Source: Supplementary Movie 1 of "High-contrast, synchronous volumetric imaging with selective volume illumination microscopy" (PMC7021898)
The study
The authors build a microscope that records a whole volume in one camera snapshot through a micro-lens array. They compare lighting only a chosen slab of the sample (selective volume illumination) with conventional wide-field illumination, in squid and zebrafish.

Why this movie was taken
It belongs to the squid-bacteria test. A hatchling Hawaiian bobtail squid (Euprymna scolopes), anaesthetised in 2% ethanol in seawater, had its mantle opened and was held in agarose, with the light organ exposed to the water. Vibrio fischeri ES114 carrying pVSV102 and expressing GFP were added about 2 h before the flow was imaged. GFP marks bacteria; squid tissue can also appear by autofluorescence. Single grey-scale panel, apparently a raw light-field recording: the regular grid comes from the lens array, and one bacterium may appear as a cluster of dots. Which illumination was used is not certain. Imaging was at 20 volumes per second; the printed clock runs from 0 to 15 s. The scale bar length is not stated for the movie (100 µm in the matching figure).

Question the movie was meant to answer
How do bacteria move in the water around the light organ, and how well can individual ones be seen with this imaging?

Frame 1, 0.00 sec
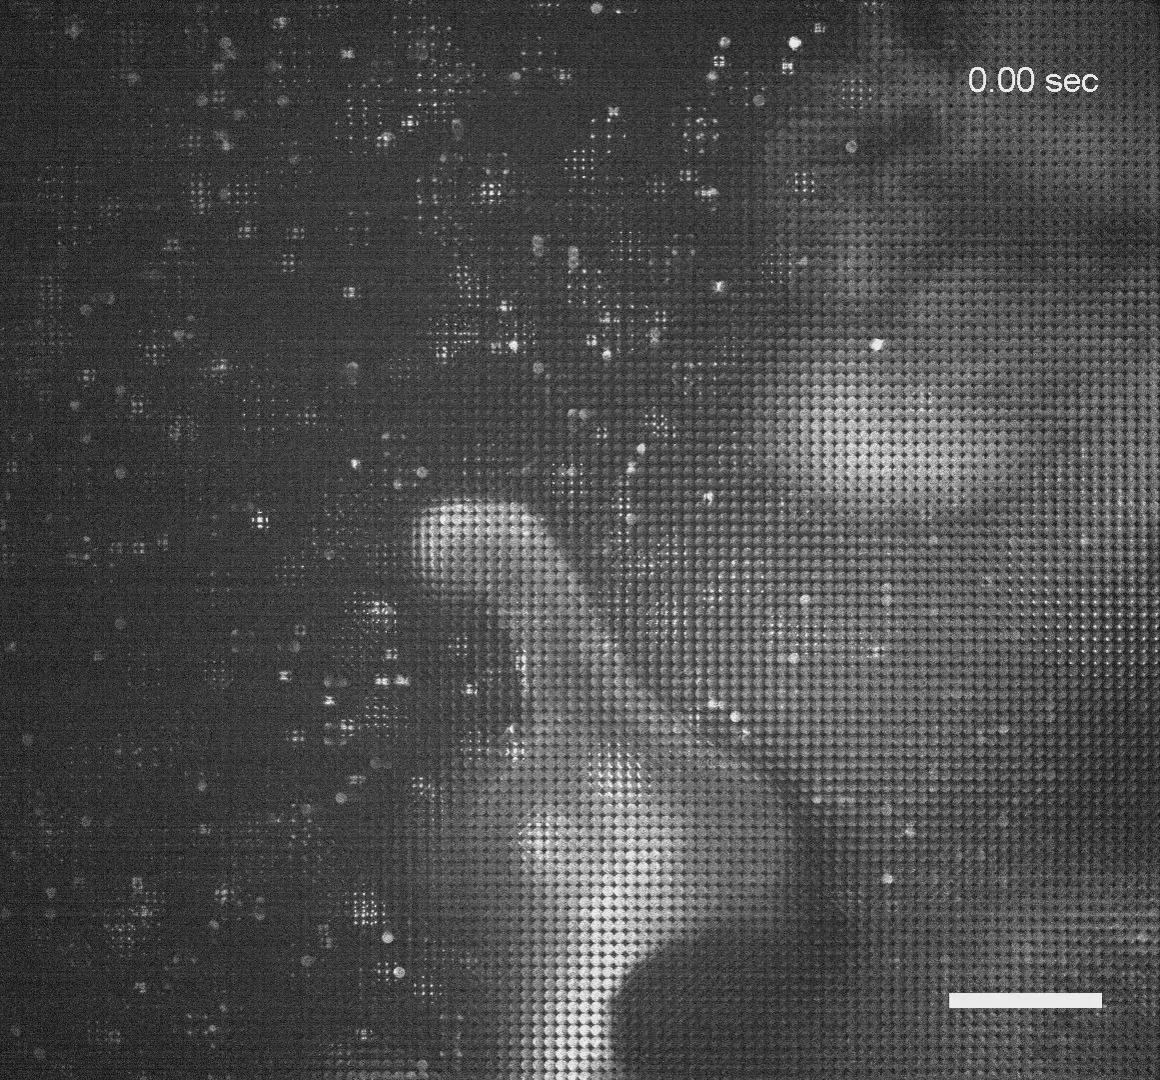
The hatchling's light organ recruits *Vibrio fischeri* from seawater, and here GFP-labelled symbionts surround the exposed tissue about 2 h after they were added. The curved, finger-like projection rising from a broad base is probably one of the organ's ciliated appendages, seen by autofluorescence, with more squid tissue beside it. In other work on hatchlings, mantle ventilation draws in water, long cilia on the appendages sweep bacteria-sized particles inward, and shorter cilia mix the water in a sheltered zone near the pores. There bacteria can gather in mucus before swimming into the crypts. With the mantle opened and the muscles anaesthetised, ventilation should contribute little, so the movie mainly tests transport by cilia, plus the bacteria's own flagellar swimming.

At this moment the bacteria are dispersed through the water, with many off the appendage tip and others overlying or near tissue. They lie at different depths: some appear as compact spots, others as grids of dots, so dot number is not cell number. I see no clear large aggregate. A short row of spots beside the appendage could be cells on a shared flow path, cells held in mucus, or chance alignment. One frame cannot separate drifting, swimming and attached bacteria; persistence and direction of motion will.

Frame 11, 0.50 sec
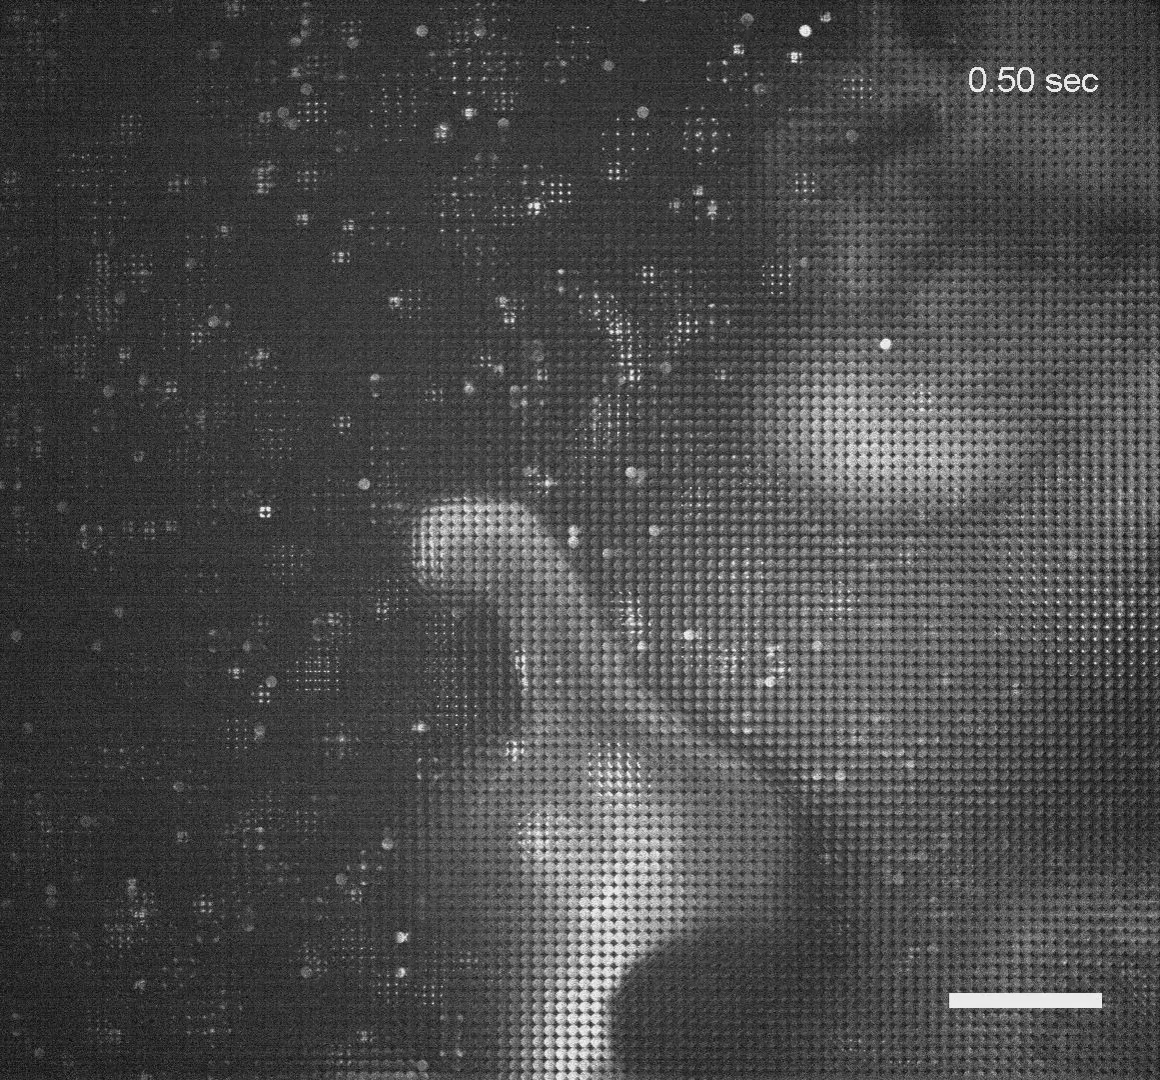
Fluid around the appendage is circulating and carrying the bacteria, and cilia are the likely drivers. Beyond the tip, neighbouring bacteria shift together toward the organ, while those beside the concave flank move together away from it. A bacterium between the two streams barely shifts, so the paths fit part of a vortex off the tip. Shared direction among neighbours argues against independent swimming as the main motion, although residual flow from opening the preparation could contribute.

Across the gap between the appendage and the larger tissue, bacteria approach the appendage. One or more linger at its edge from about 0.25 s, perhaps slowed near the surface or briefly held. The short row seen earlier moves inward and breaks up, making a shared flow path or chance alignment likelier than capture in mucus.

Bright spots along the concave edge stay put and could be attached bacteria or autofluorescence. The appendage holds its shape, so its bending is not driving the flow; the cilia themselves are not resolved.

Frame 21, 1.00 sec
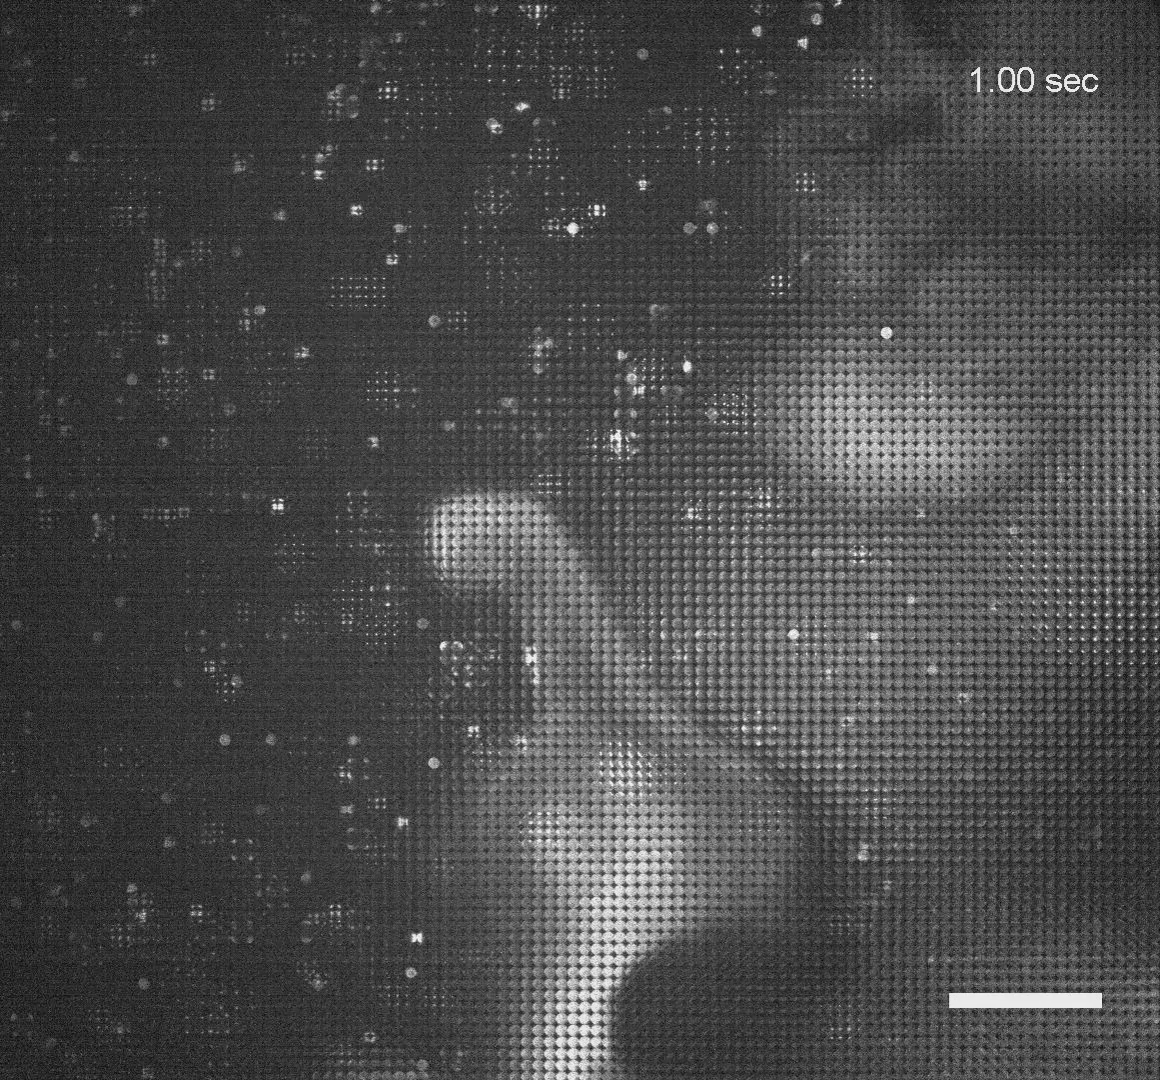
Fluid continues to carry bacteria around the appendage, and the flow now also appears to have a depth component. Beyond the tip, bacteria still travel together toward the organ. Closer in, between tip and tissue, several spread dot grids tighten into compact spots, which fits cells shifting in depth toward the focal plane in a turning zone of the flow. On the convex side, a compact group at the flank near 0.50 s spreads over the shaft by about 0.65 s, so those cells pass above or below the tissue rather than stick. A cluster then emerges in the concave bay from about 0.80 s. These are probably the same cells, which would have crossed at roughly 250 µm/s if the bar is 100 µm, but their signal over the shaft is too faint to follow without a break.

Just before 1.00 s the appendage jerks toward the larger tissue: its tip moves about 9 µm within 0.15 s, its base about half as far, and the larger tissue shifts at the same moment. A whole-organ tug of this kind points to a contraction somewhere in the body rather than fluid drag. The flow was already running, and bacteria leaving the bay slow during the jerk, so the tug does not start the flow. The concave-edge spots travel with the appendage, so they belong to it, as attached bacteria or autofluorescence.

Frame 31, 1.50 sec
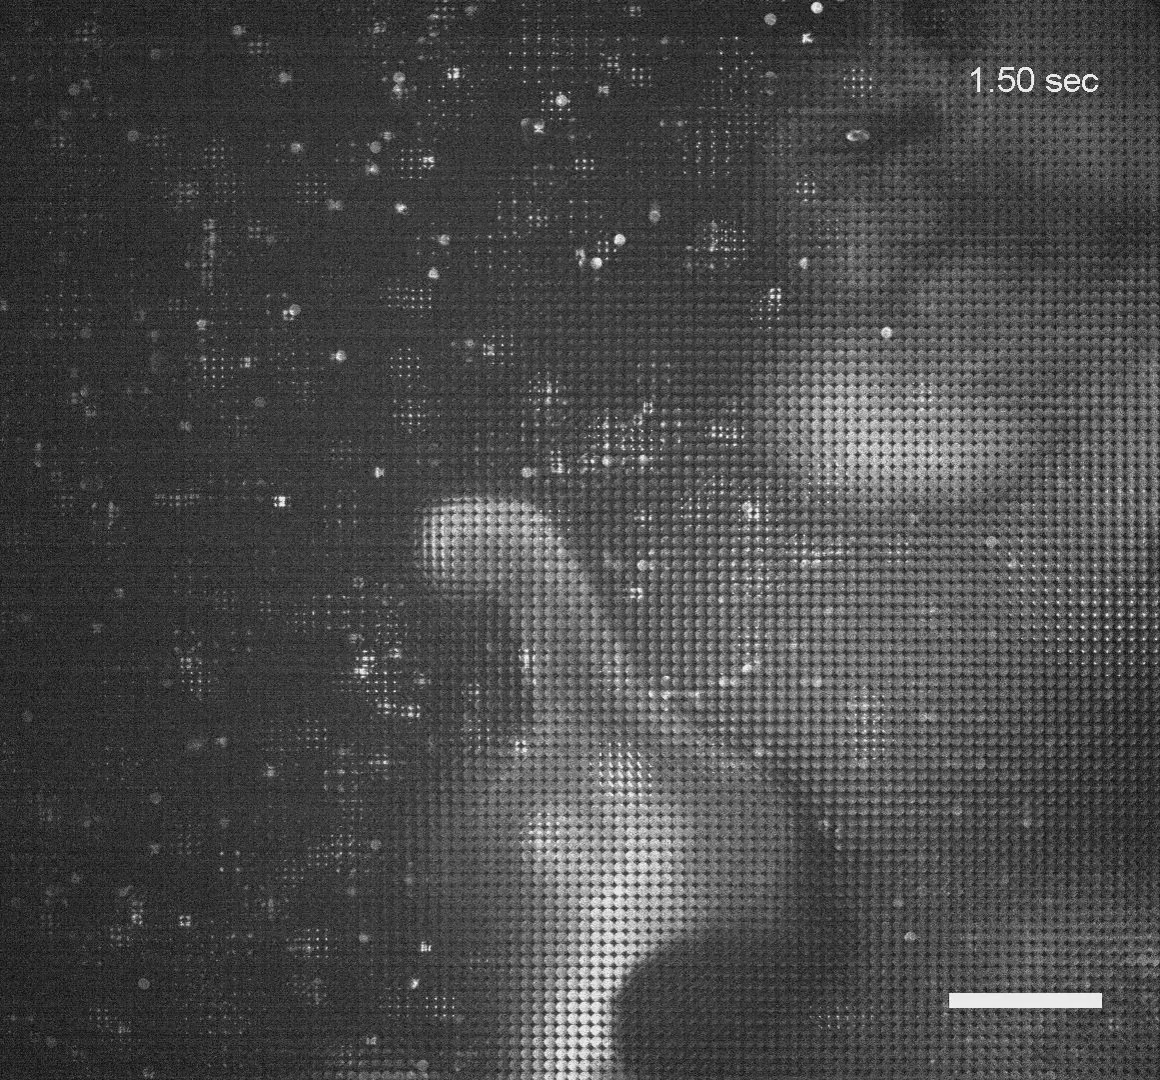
Cilia-driven fluid probably maintains a recirculating vortex off the appendage tip, with bacteria now filling in more of the loop. The group in the concave bay is carried steadily away from the appendage and loosens as it goes. Farther out, cells drift back toward the tip side, while those beyond the tip still move toward the organ. A bacterium between these streams stays almost fixed, as expected near the vortex centre. Some cells swept out could therefore be carried past the organ again.

Between tip and tissue, the slow cluster stretches into an oblique band. Shear probably separates its cells, and renewed dot-spreading suggests some are leaving focus, so this does not look like aggregation. Several bacteria beside the larger tissue barely move, either in slow near-surface fluid or attached. On the convex flank, others still approach the appendage, with no clear capture.

The appendage relaxes outward by about 4 µm after its jerk, much more slowly than it was pulled in. Water leaving the bay is back at full speed by about 1.3 s, so the loop does not depend on the tug.

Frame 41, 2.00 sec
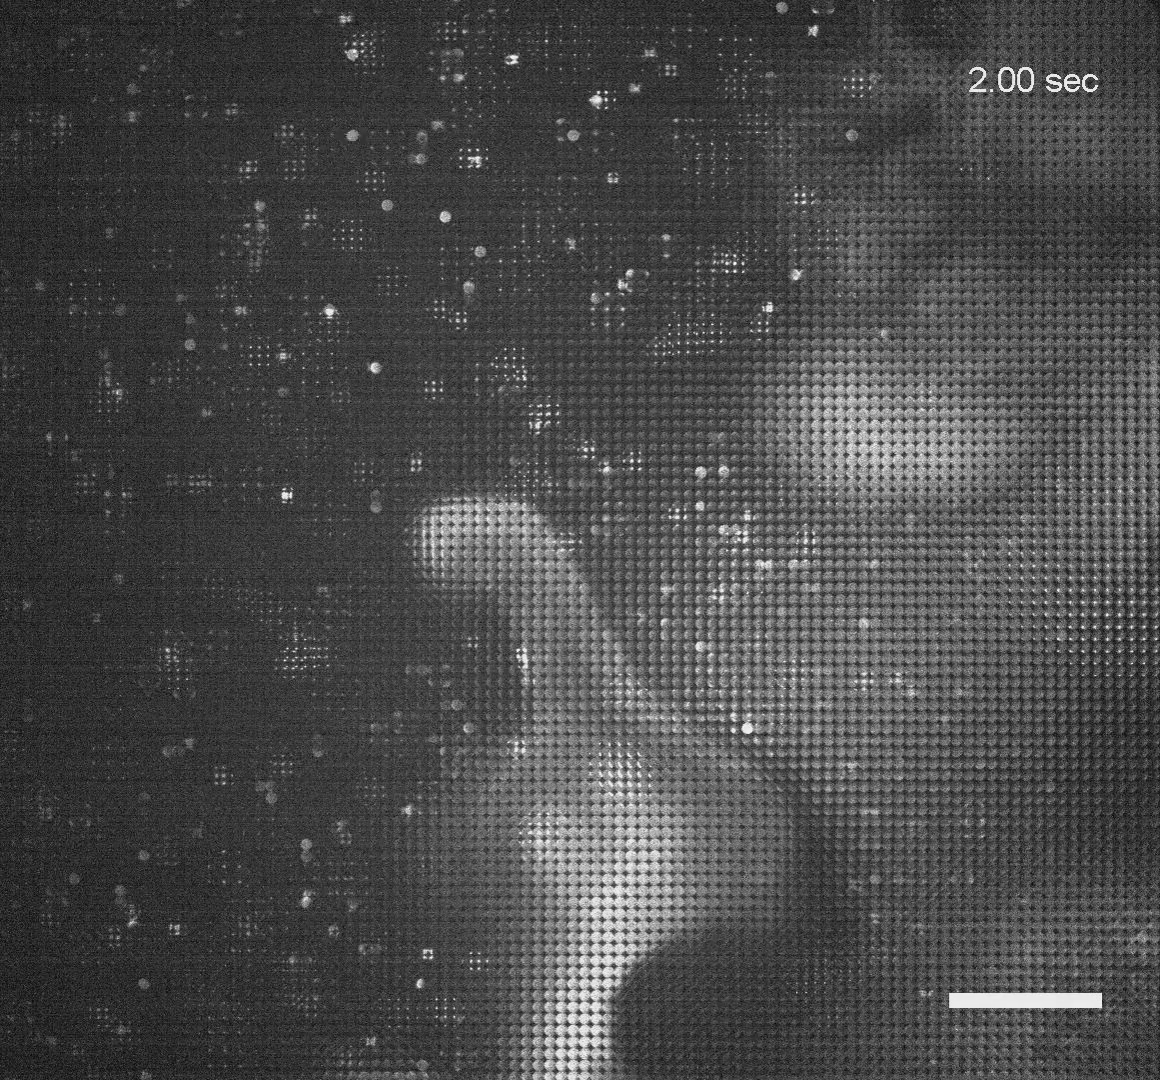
The loop off the appendage tip persists in the same form, pointing to a steady driver such as beating cilia rather than flow left over from opening the mantle. Bacteria beyond the tip still advance in parallel toward the organ, while the one at the presumed vortex centre scarcely moves. The concave bay nearly empties: its group drifts outward and blurs into spread dot grids, so the cells are probably also leaving the focal depth.

Between tip and tissue, the oblique band breaks into separate signals spread along the gap, confirming passing cells rather than an aggregate. One dot grid there tightens into paired compact spots, probably a bacterium nearing focus. The short row at the appendage's convex base moves inward, then fades. A bright signal rests on that edge from about 1.75 s, but it is too brief to call capture.

Beside the larger tissue, several bacteria creep along together and one fades in place, favouring slow near-surface water over attachment for these cells. The appendage sways slightly farther outward.

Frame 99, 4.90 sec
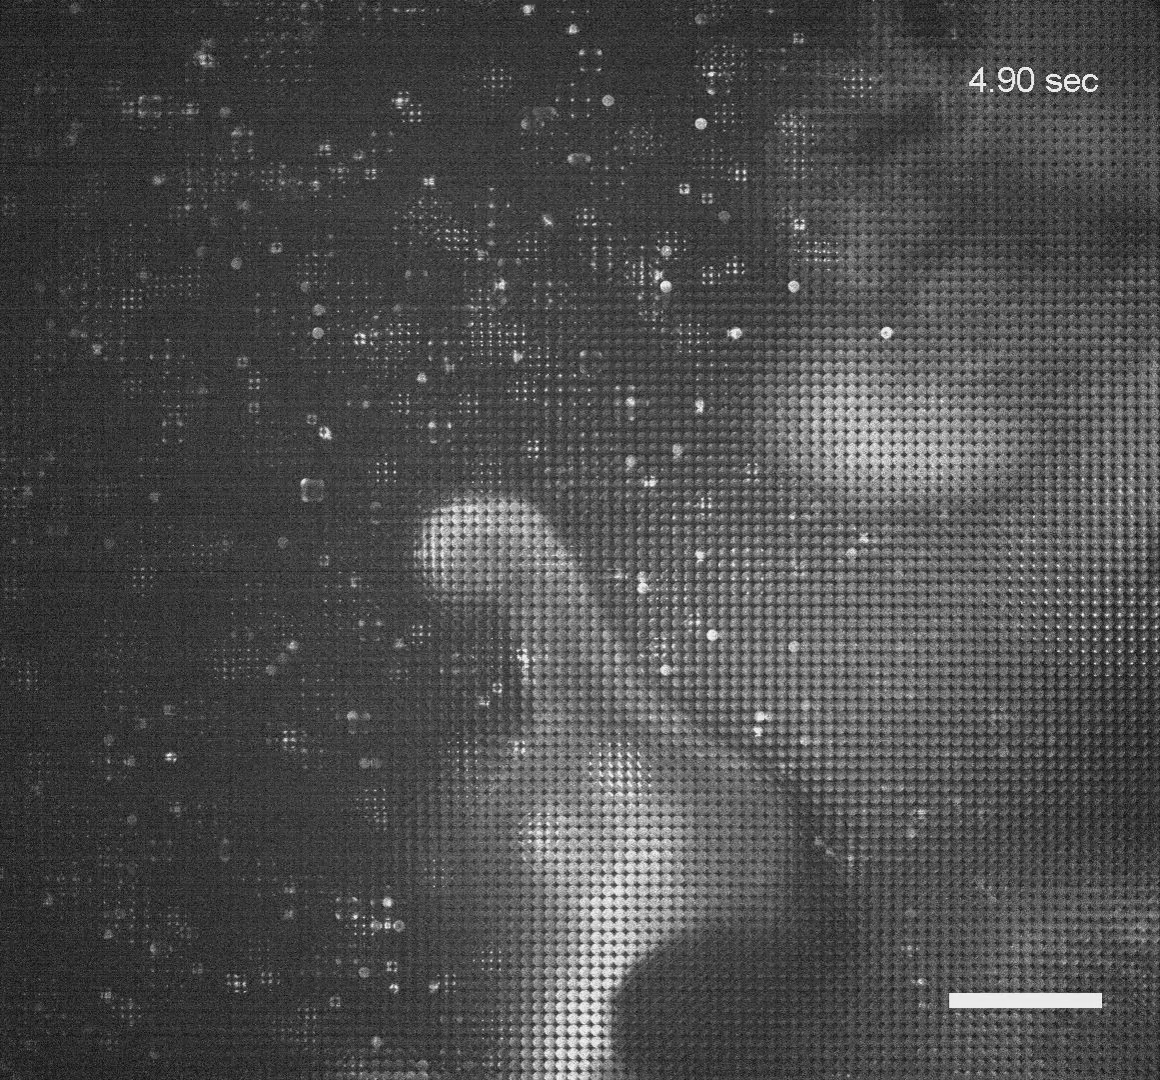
Cilia-driven flow probably still holds the loop off the appendage tip in place nearly 3 s later, while the bacteria riding it are replaced. The bacterium near the presumed vortex centre shows this best: it drifts only about 15 µm as others stream past, sharpens to a single disc near 3.95 s, then opens into a square ring at 4.90 s, so it is shifting steadily in depth through the focal plane. The concave bay, almost empty at 2.00 s, receives groups around 2.6 s and again around 3.4–3.9 s, each swept outward. These could be returning cells or new arrivals.

Between tip and tissue, the dense signals thin, return around 4.0 s and thin again to scattered spots, which shows passage rather than aggregation. The bright signal on the convex base is not clearly retained.

At about 3.2 s the appendage jerks toward the larger tissue, its tip moving about 11 µm within 0.15 s with the base and larger tissue shifting too, then relaxes over more than a second. The earlier tug near 1.00 s was therefore not a single accident. Bacteria leaving the bay slow for about a quarter of a second and then recover.

Over the larger tissue, at least two compact spots stay almost fixed, one brightening. They are better candidates for attached bacteria than the creeping cells noted earlier, although very slow near-surface water or autofluorescence remains possible.

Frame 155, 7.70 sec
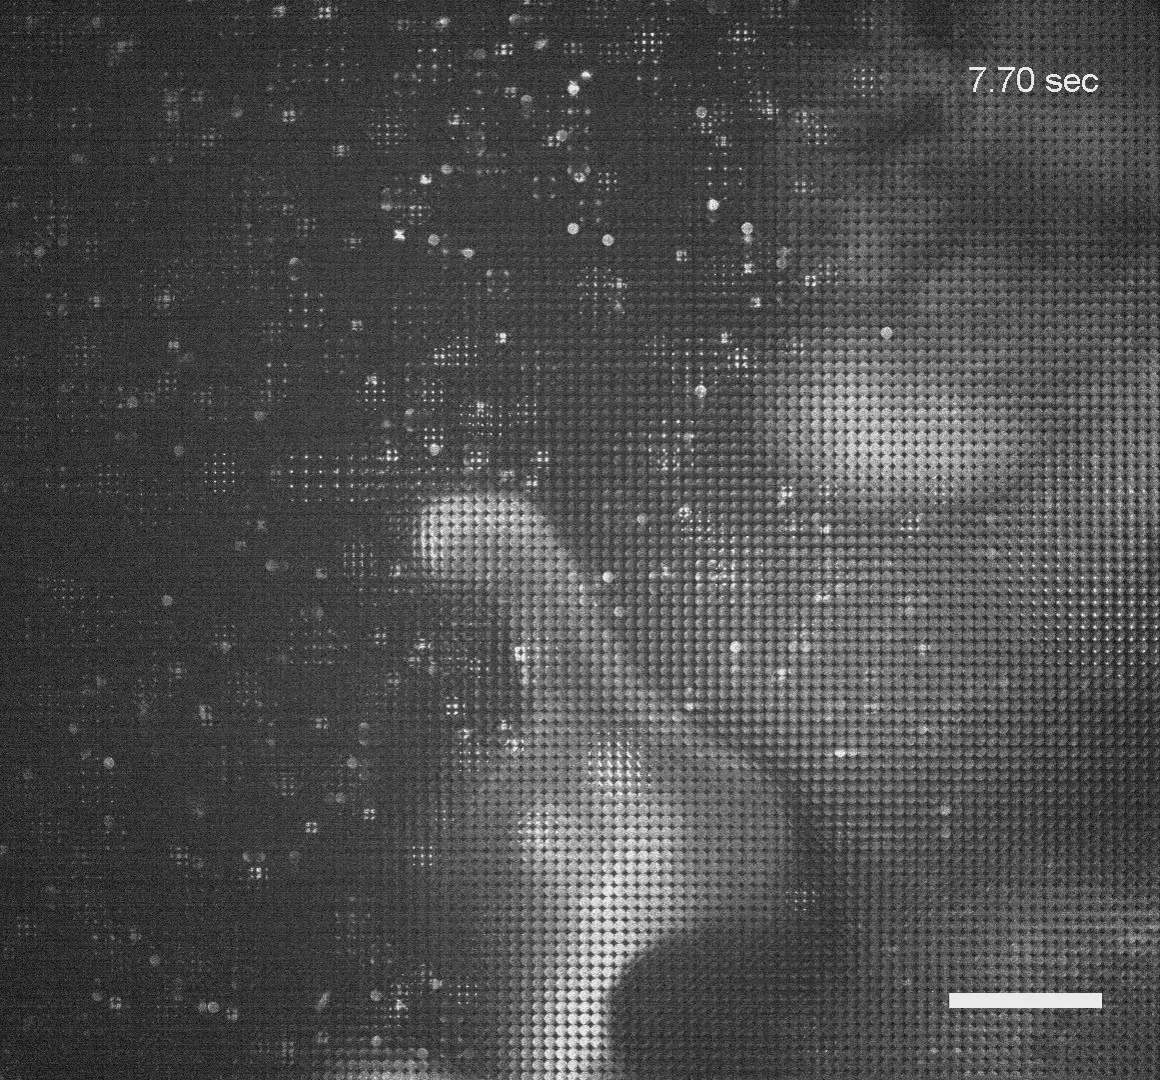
Cilia-driven circulation probably still supplies the organ at a steady rate, because bacteria keep passing through the same loop. At the far side of the loop, a short row of bacteria crosses toward the inward stream between about 7.2 and 7.7 s, keeping its spacing. If the bar is 100 µm, cells here move at about 50–75 µm/s, a speed swimming could also reach, so it is their shared motion that argues for transport by fluid.

The appendage jerks inward twice more, near 5.3 and 7.0 s, each time by about 10 µm at the tip. Water leaving the concave bay drops to about half speed during each jerk and recovers within about half a second. The tugs therefore disturb the stream briefly, and something else, most likely cilia, keeps it going between them.

The bacterium near the presumed vortex centre barely shifts sideways, but its square ring opens into an ever wider dot grid. It is probably moving steadily in depth, perhaps carried along the vortex axis, so the flow is more likely spiral than flat.

Fresh groups reach the tip, the gap and the concave bay without forming a lasting aggregate. Over the larger tissue, only one compact spot stays fixed throughout, leaving it as the sole strong candidate from the earlier pair for attachment, or for autofluorescence.

